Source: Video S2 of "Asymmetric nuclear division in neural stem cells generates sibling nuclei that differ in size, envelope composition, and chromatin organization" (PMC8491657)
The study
The authors image living neural stem cells (neuroblasts) from Drosophila larval brains, together with electron microscopy, drug treatments and RNAi, to ask how the nuclear compartment is handled when these cells divide.

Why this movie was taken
It is part of the basic description of untreated neuroblasts, one of several movies using different membrane markers. The neuroblast expresses BIP::SfGFP::HDEL, a reporter in the lumen of the endoplasmic reticulum (ER), and Cherry::Jupiter, a microtubule-binding marker of the spindle. Three panels show the same field: left, ER reporter (white); middle, Cherry::Jupiter (white); right, merge (ER green, Jupiter red). Other cells surround the neuroblast; the caption does not say whether this is an intact brain or a culture. The clock in the merge is set to zero at anaphase onset and runs from -11 min to +9 min over 41 frames, so about 30 s apart. Scale bar (left panel) 5 µm.

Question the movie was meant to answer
Where is the ER reporter, relative to the spindle, before, during and after division, and does its distribution change?

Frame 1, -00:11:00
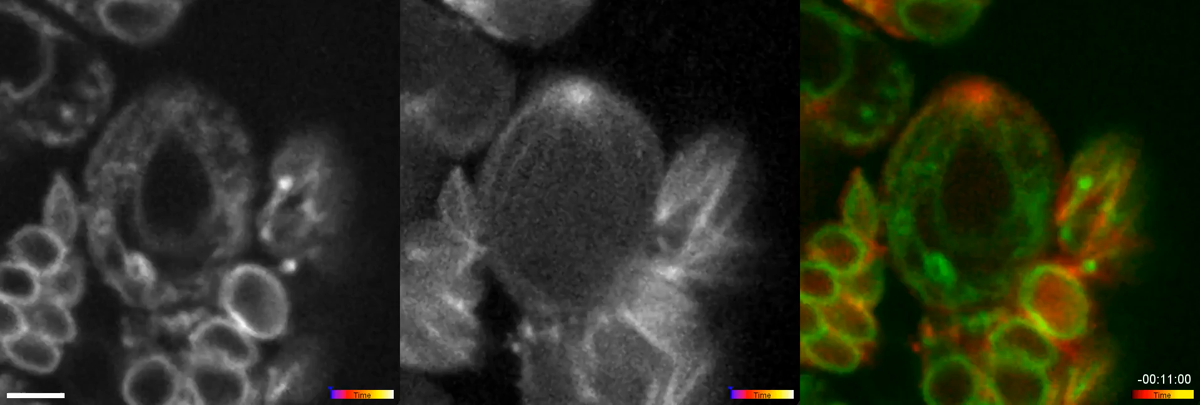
The large cell is a neuroblast, a stem cell that divides asymmetrically into another neuroblast and a small ganglion mother cell, which usually divides once more to give neurons or glia. The small cells clustered at one side are probably its progeny, each little more than a nucleus in a thin ER shell. BIP::SfGFP::HDEL fills the ER lumen, which is continuous with the space between the two nuclear membranes, so it outlines the nuclear envelope without entering the nucleus. Cherry::Jupiter reports microtubules. In many animal cells mitosis dismantles the envelope; the question here is where these membranes go once a spindle forms, and how they are shared between unequal daughters.

Eleven minutes before anaphase, the neuroblast has not built a spindle. An unbroken ER rim encloses a dark, tapered nucleus, and reticular ER spreads through the surrounding cytoplasm, with a denser patch on the progeny side. Microtubules focus at one pole, opposite most of the progeny, with faint fibres running along the cortex. This is probably the apical centrosome, which in fly neuroblasts stays active through interphase; no second focus is visible in this plane. The cell is therefore in late interphase or early prophase, with its nuclear compartment apparently still closed.

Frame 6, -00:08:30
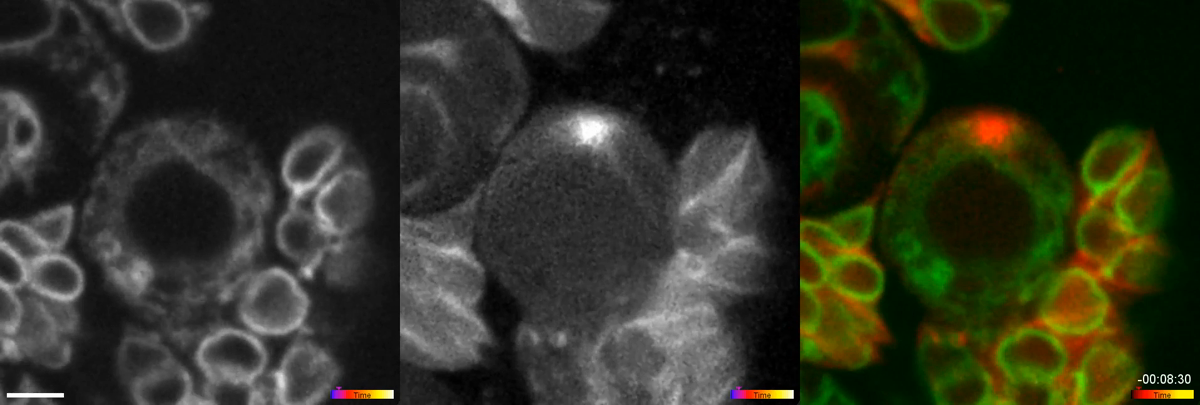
The neuroblast is moving into prophase: its apical centrosome is maturing and the cell is rounding up. The Cherry::Jupiter focus at that pole about doubles in total signal and swells from a flat cap under the cortex into a larger, rounder aster, while the faint fibres along the cortex fade. Most of the rise comes in the first 1.5 minutes. This fits mitotic entry, when centrosomes gain nucleating capacity and long interphase microtubules give way to short, dynamic ones, although a shift in focal plane could add to it.

The nucleus also changes shape steadily, from a teardrop pointing at the centrosome to a broad, nearly round profile. Interphase microtubules may have been drawing out or squeezing that tip and then released it; chromatin condensation or nuclear swelling could contribute. The apparent growth is less certain, because neighbouring nuclei come into view and the focal plane has shifted.

The ER reporter still rings the nucleus and stays out of it, with a reticular network and denser patches around it. No spindle fibres cross the nucleus, so the envelope probably still keeps microtubules out. No second centrosome is visible yet.

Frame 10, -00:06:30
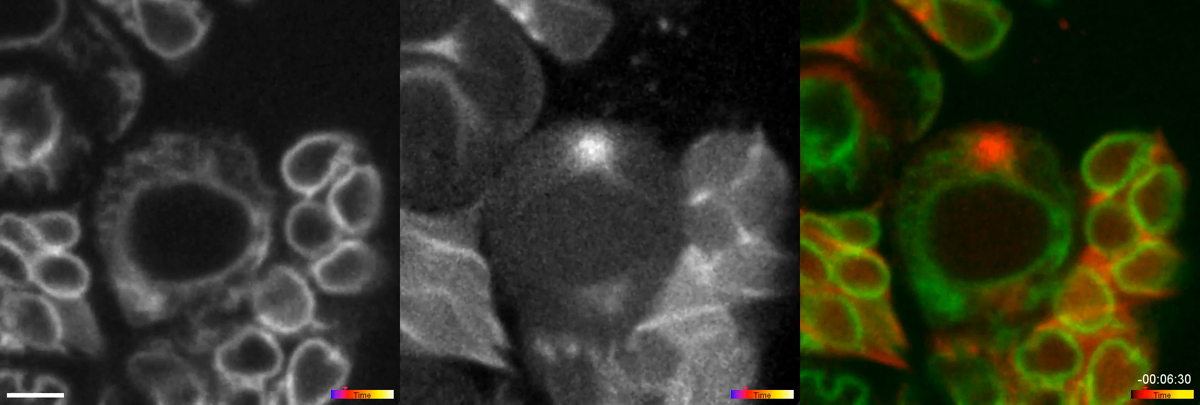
The neuroblast is probably assembling its second spindle pole while its nucleus is still bounded by membrane. A diffuse Cherry::Jupiter patch gradually appears between the nucleus and the progeny-side cortex, opposite the apical focus. In other work on fly neuroblasts, the second centrosome is inactive in interphase, wanders through the cytoplasm and becomes a second microtubule centre near the basal cortex in prophase (PMC7433902), which fits this patch. It is still blurred, so it could lie partly out of plane. The apical aster stays strong throughout; its slight dimming in the last frame may be only focus.

The nucleus becomes an oval, wider across the pole-to-pole axis (about 10 µm) than along it (8.5 µm). Microtubules pushing from both sides could flatten it, though a shift in focal plane may contribute to its larger profile. ER now forms a smoother, sharper rim, thickest along the nuclear flanks, while a lacy network remains in the cytoplasm. The rim is unbroken and no fibres cross it, so microtubules have not visibly entered. Diffuse Cherry::Jupiter says less about the barrier: the nucleus is darker than the aster-rich cytoplasm at the poles but matches the cytoplasm at its flanks.

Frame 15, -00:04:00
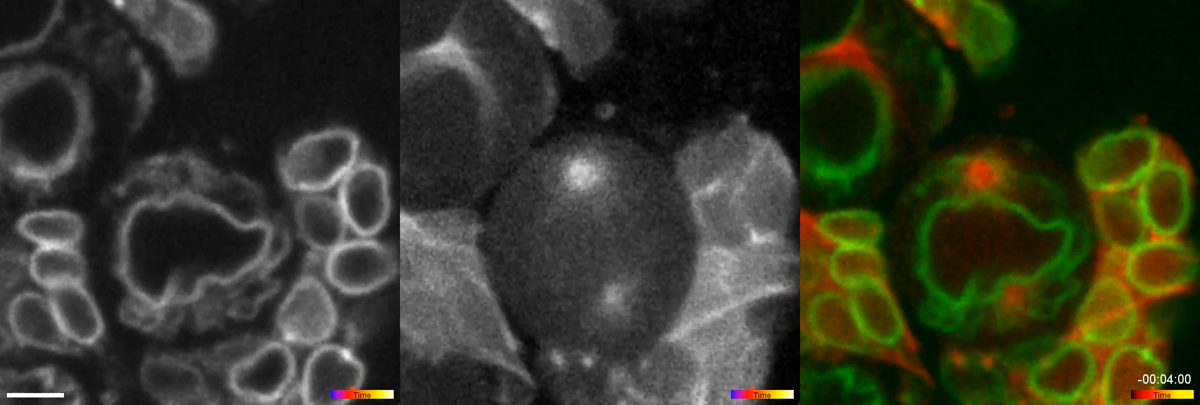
The neuroblast appears to be opening its nucleus to soluble proteins while the surrounding membrane stays in place. Cherry::Jupiter inside the nucleus starts to rise by about -5:30, passes the level of the flanking cytoplasm, and by -4:00 is roughly 20% above it, although the ER reporter still draws a sharp, nearly continuous rim in the same plane. Soluble marker has therefore probably leaked in, perhaps through partly disassembled nuclear pores, and the excess may be marker on short microtubules or signal from asters just out of plane. No distinct spindle fibres are visible inside yet. In another cell of this study a soluble nuclear reporter also escaped before spindle fibres appeared.

The membrane changes shape only after the rise has begun. The envelope is a smooth oval until -5:30, undulates slightly at -5:00 and buckles by -4:30, first on its apical shoulder about 6 µm from the apical focus. A second, basal fold follows at -4:00, about 4 µm from the basal focus. The nuclear profile also loses roughly a third of its area in that last minute. Lamina weakening and loss of volume once the barrier leaks could explain folds that form away from both centrosomes; pulling by astral microtubules could contribute. The rim blurs near the basal fold, but a true gap cannot be distinguished from oblique membrane.

The basal focus sharpens, supporting its identity as the second centrosome. Meanwhile lacy ER gathers into fewer, longer profiles alongside the envelope, probably the start of a layered membrane around the future spindle.

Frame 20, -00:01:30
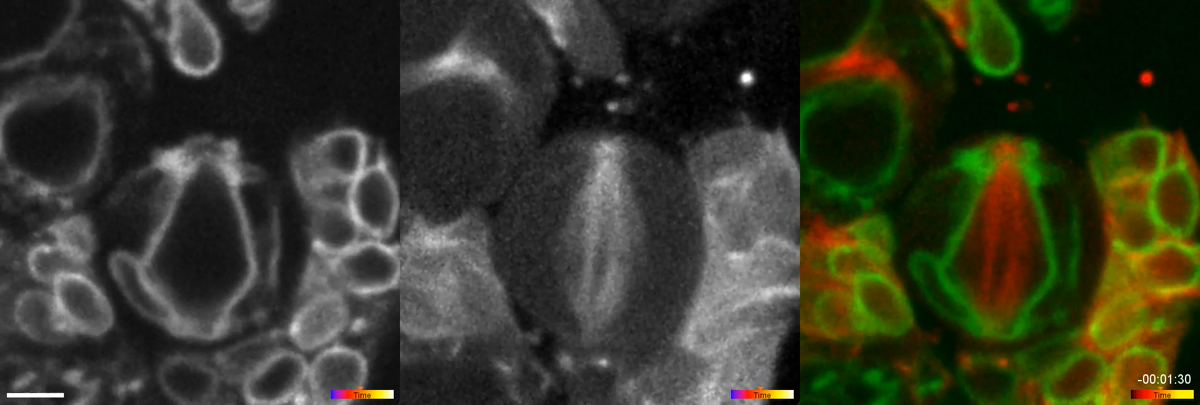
The neuroblast builds its spindle inside the old nuclear space, and the surrounding membrane is remodelled into a spindle-shaped envelope rather than dispersed. Faint Cherry::Jupiter signal bridges the two centrosomes at -3:30, and distinct fibres span the space by -3:00. This supports the earlier inference that the nuclear barrier had been lost. Tubulin and assembly factors probably entered with the marker, while microtubules may have grown in through polar openings or nucleated inside.

The membrane follows within about a minute: its buckled, transverse oval becomes a diamond stretched from pole to pole, with smooth, taut sides. Spindle elongation and microtubule-linked pulling at the poles probably draw it out, since the fibres do not fill its wide middle. ER piles up on either side of the apical centrosome, leaving a dimmer gap that may be a polar opening; basally, ER still crosses the tip. Outside, the lacy ER has consolidated into sheet-like profiles along the flanks. ER reporter stays out of the spindle, so the compartment remains bounded though probably permeable.

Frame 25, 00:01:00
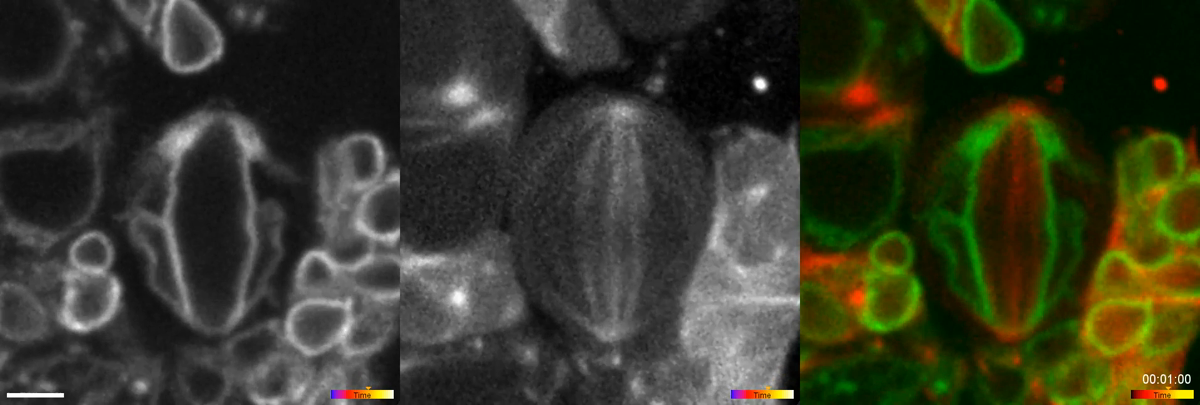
The neuroblast enters anaphase, and the membrane around its spindle reshapes without dispersing. For 1.5 minutes the envelope keeps nearly the same width and lengthens only slightly, as expected of a metaphase spindle under balanced forces; its blunt basal end draws to a point around the basal spindle pole, though that pole may also be coming into plane. Within a minute of anaphase onset the diamond becomes a longer, narrower, almost parallel-sided envelope, its interior growing from about 13.5 to 17 µm long and shrinking from 7.5 to 6 µm wide. The cell lengthens along the same axis, so the poles are probably moving apart and stretching membrane attached near them. Loss of the outward push from a wide metaphase chromosome plate could also let the sides collapse inward, but chromosomes are unlabelled, so their separation is inferred from the clock. Slight waviness in the sides suggests tension is not uniform.

The spindle dims and resolves into separate bundles, while faint fibres now curve beneath the cortex. Falling Cdk1 activity probably favours this astral growth, though focus may contribute.

Apical ER spreads from compact masses down the flanks, and outer folds still meet the envelope near mid-spindle. No lateral break is visible, and ER reporter remains excluded from the spindle.

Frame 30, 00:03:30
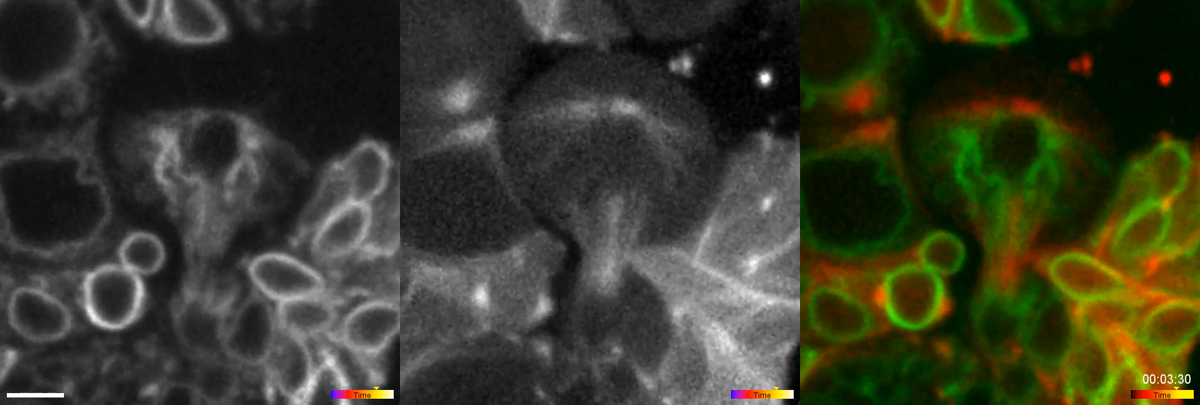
The neuroblast divides asymmetrically, and its spindle envelope is pinched down around the central spindle instead of being dispersed. By 2:00 the cell is pear-shaped and the membrane follows, narrowing first on the basal side and leaving an apical bulb. The furrow then tightens to a neck by 3:30, around Cherry::Jupiter bundles that have lost their apical reach, presumably the central spindle. Its basal position foreshadows a large neuroblast and a small ganglion mother cell.

From 2:30, ER reporter appears between the converging walls, and by 3:30 it fills the region between the poles. Membrane may be invading the midzone, or the collapsing walls may be seen obliquely. The apical bulb shrinks from about 6.5 to 4.5 µm and becomes a nearly enclosed, ER-free compartment, probably holding chromosomes. Its basal counterpart emerges by 3:00 at the other end of the central spindle, beside a neighbouring nucleus, and by 3:30 is a dark pocket about 3.5 µm wide with an ER rim around most of it. Old envelope therefore seems to contribute directly to both new ones. Most visible ER stays apically, where the aster flattens into a cortical arc.

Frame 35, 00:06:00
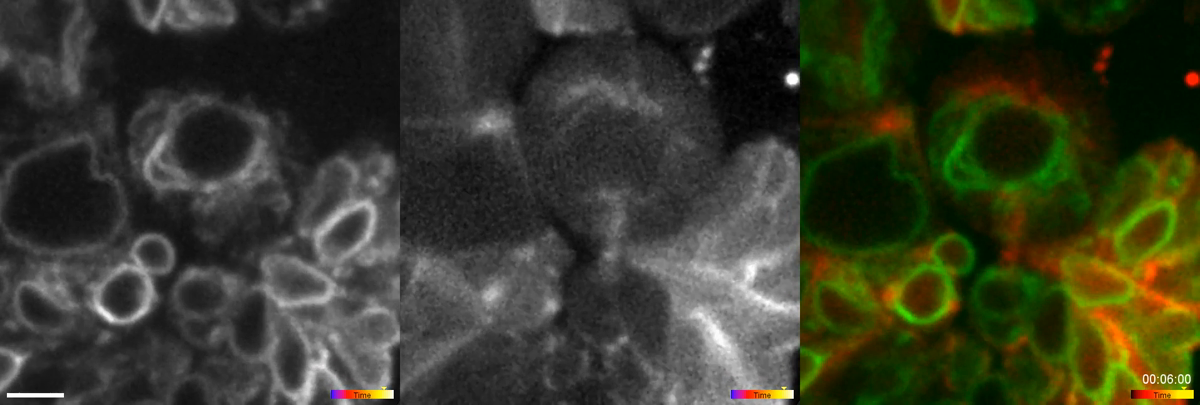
The neuroblast is rebuilding two unequal nuclei from the membrane that surrounded its spindle. The small apical compartment changes little until about 4:30, then expands steadily, from about 4.5 to nearly 7 µm across by 6:00, and its ragged border becomes a smooth, nearly continuous rim by 5:30. Resumed nuclear import and chromatin decondensation probably drive the swelling, with surrounding ER supplying membrane. A separate fold remains beside this nucleus, perhaps a leftover wall of the spindle envelope not yet absorbed. The basal compartment, presumably the ganglion mother cell nucleus, becomes a distinct ER ring but stays about 3 to 4 µm across, so in this plane the size difference comes mainly from growth on the neuroblast side.

ER largely leaves the neck by about 5:00, so its earlier filling was transient: the old envelope is divided between the daughters, with most visible ER kept by the neuroblast. The central spindle narrows and fades as the furrow tightens. A bright Cherry::Jupiter spot appears at the neck at 5:00 and weakens by 6:00, probably the forming midbody, perhaps drifting out of focus. Microtubules still cross the neck, so abscission is not evident. The apical cortical arc also weakens and becomes more diffuse.

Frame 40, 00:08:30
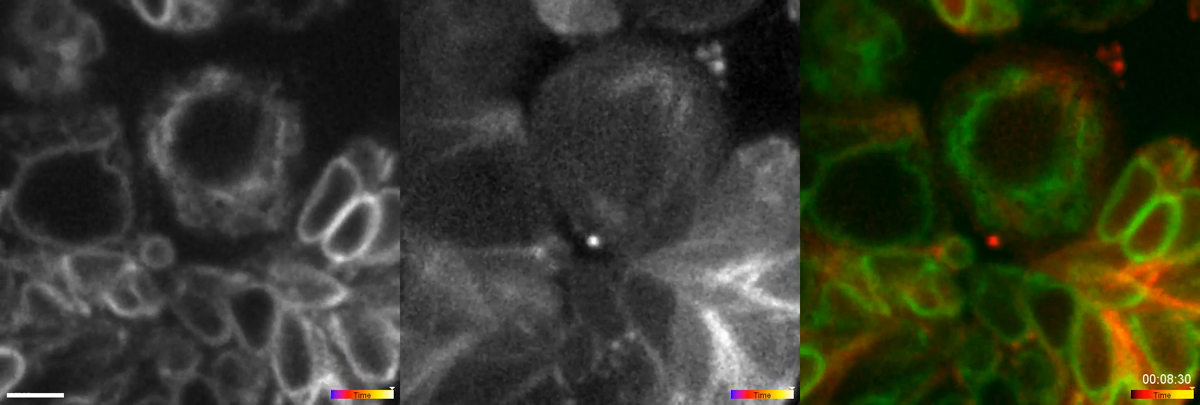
The neuroblast is completing telophase and returning toward an interphase layout. Its nucleus grows from nearly 7 µm to about 8 µm by 7:30, probably through continued import and chromatin decondensation, and then shows no further increase in this plane. The separate fold beside it loses its outline by about 8:00 as ER thickens into a lacy layer around the nucleus and spreads basally. Leftover spindle-envelope membrane has probably merged with the nuclear rim or ER network, though the focal plane is also shifting. The ganglion mother cell's presumed nucleus becomes more elongated, but that shift makes its growth uncertain.

The central spindle fades by about 7:00. A Cherry::Jupiter spot emerges at the neck at 7:30 and becomes bright and compact by 8:30, strengthening the midbody interpretation: the remaining microtubules are probably bundled tightly there. Its presence does not tell us whether abscission has occurred. The apical microtubule arc gives way to fibres along one flank, probably interphase array regrowth. The nucleus is clearly darker than the cytoplasm only on that microtubule-rich flank; elsewhere the two are similar, much as they were before division, so Cherry::Jupiter cannot show how far nuclear exclusion has recovered.

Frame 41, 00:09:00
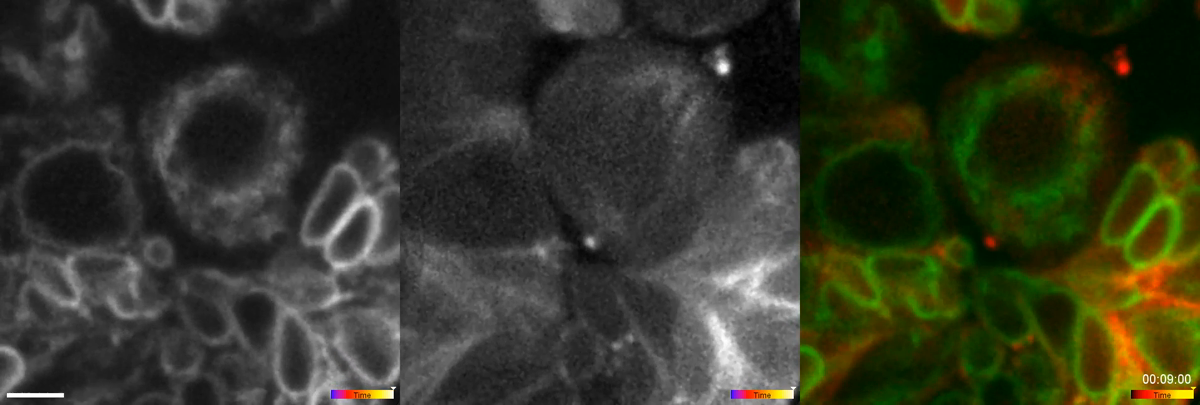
The neuroblast changes little in these last 30 seconds and remains in late telophase or very early interphase. Its nucleus keeps its size, about 8 µm across, while its ER rim and the surrounding ER both look softer, so the focal plane has probably moved slightly. The presumed midbody persists at the basal edge but dims, which may also be focus, so abscission remains unresolved.

The return to interphase layout is incomplete: microtubules still run along one apical flank without the compact apical focus seen at -11:00. Nuclear exclusion is harder to judge. Cherry::Jupiter is hardly weaker in the new nucleus than in most of its cytoplasm, but the same was true of the closed nucleus at -11:00. In another cell of this study a soluble nuclear reporter was still re-accumulating well after 9 minutes, so import is probably still recovering here, unseen by this marker.

Across the movie, ER-derived membrane surrounds the spindle throughout, becomes leaky without dispersing, and is remodelled and shared unequally between the daughters. Whether it is sealed at the poles cannot be judged here.

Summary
The neuroblast divides asymmetrically while ER-derived membrane surrounds its spindle throughout. At -11:00 the ER reporter rings a closed nucleus and microtubules focus at one apical pole. By -6:30 the apical centrosome is stronger, a second, basal focus is appearing and the nucleus is broad and oval. From about -5:30 Cherry::Jupiter rises inside the nucleus and by -4:00 exceeds the flanking cytoplasm by about 20% while the membrane rim persists, so the barrier has probably become leaky; the rim buckles only from -4:30. Distinct spindle fibres span the space by -3:00, and the membrane is drawn into a diamond, flanked by sheet-like outer ER. After anaphase onset this envelope lengthens and narrows (1:00), then pinches around the central spindle (3:30). A small apical compartment swells into the neuroblast nucleus, from about 4.5 µm at 3:30 to nearly 7 µm by 6:00 and about 8 µm by 7:30, then stops growing in this plane. A basal compartment, presumably the ganglion mother cell nucleus, emerges by 3:00, is a distinct ring by 6:00 and stays about 3 to 4 µm across over that time. By 9:00 a presumed midbody remains, abscission is unresolved and the interphase array is only partly rebuilt.

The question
The movie answers clearly for ER distribution. Before division, the reporter outlines the nucleus and forms a cytoplasmic network (-11:00, -6:30). During metaphase and early anaphase it lies around the spindle and is excluded from it, as a continuous-looking lateral envelope with outer sheets and an apical concentration (-1:30, 1:00). It briefly appears in the midzone (2:30 to about 5:00), then surrounds the new nuclei, with most visible ER in the neuroblast (6:00, 9:00). The distribution therefore changes greatly without dispersing. The movie only partly shows what the membrane is: a lumenal reporter cannot separate nuclear envelope from ER, and one plane cannot show whether the poles are sealed. Cherry::Jupiter is a poor gauge of the nuclear barrier, because it binds microtubules and is only weakly excluded from this neuroblast's nucleus even before division.

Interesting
1. Nuclear Cherry::Jupiter rises about a minute before the envelope buckles, and the folds form about 4 to 6 µm from the centrosomes, so leakage and lost volume may fold the membrane more than direct centrosomal pushing does. At 6:00 a neighbouring large nucleus is notched beside a microtubule focus while still excluding Cherry::Jupiter, suggesting that centrosomal force can also indent an unleaky nucleus. Moderately sure of the order, unsure of the cause. Test: image a soluble nuclear reporter with lamin, and depolymerise microtubules or inhibit dynein in prophase.

2. ER fills the midzone transiently (2:30 to about 5:00), beginning before the apical nucleus expands. Membrane entering there could close the inward faces of the daughter nuclei. Fairly sure of the signal, unsure of its meaning, because collapsing walls seen obliquely could look similar. Test: fast 3D imaging with chromosome and inner nuclear membrane markers, plus correlative electron microscopy.

3. ER is concentrated at the apical pole by -1:30, about three minutes before the cell turns pear-shaped, and only the apical nucleus then clearly grows, so early ER asymmetry may help give the neuroblast more membrane and a larger nucleus. In other work, neuroblasts gather extra ER at the apical pole by metaphase, and the extra ER is lost without functional centrosomes (PMC4554919). The link to nuclear size is tentative from one plane and one cell. Test: measure ER and nuclear volumes in 3D, then disrupt aPKC or centrosome asymmetry and ask whether nuclear growth changes.

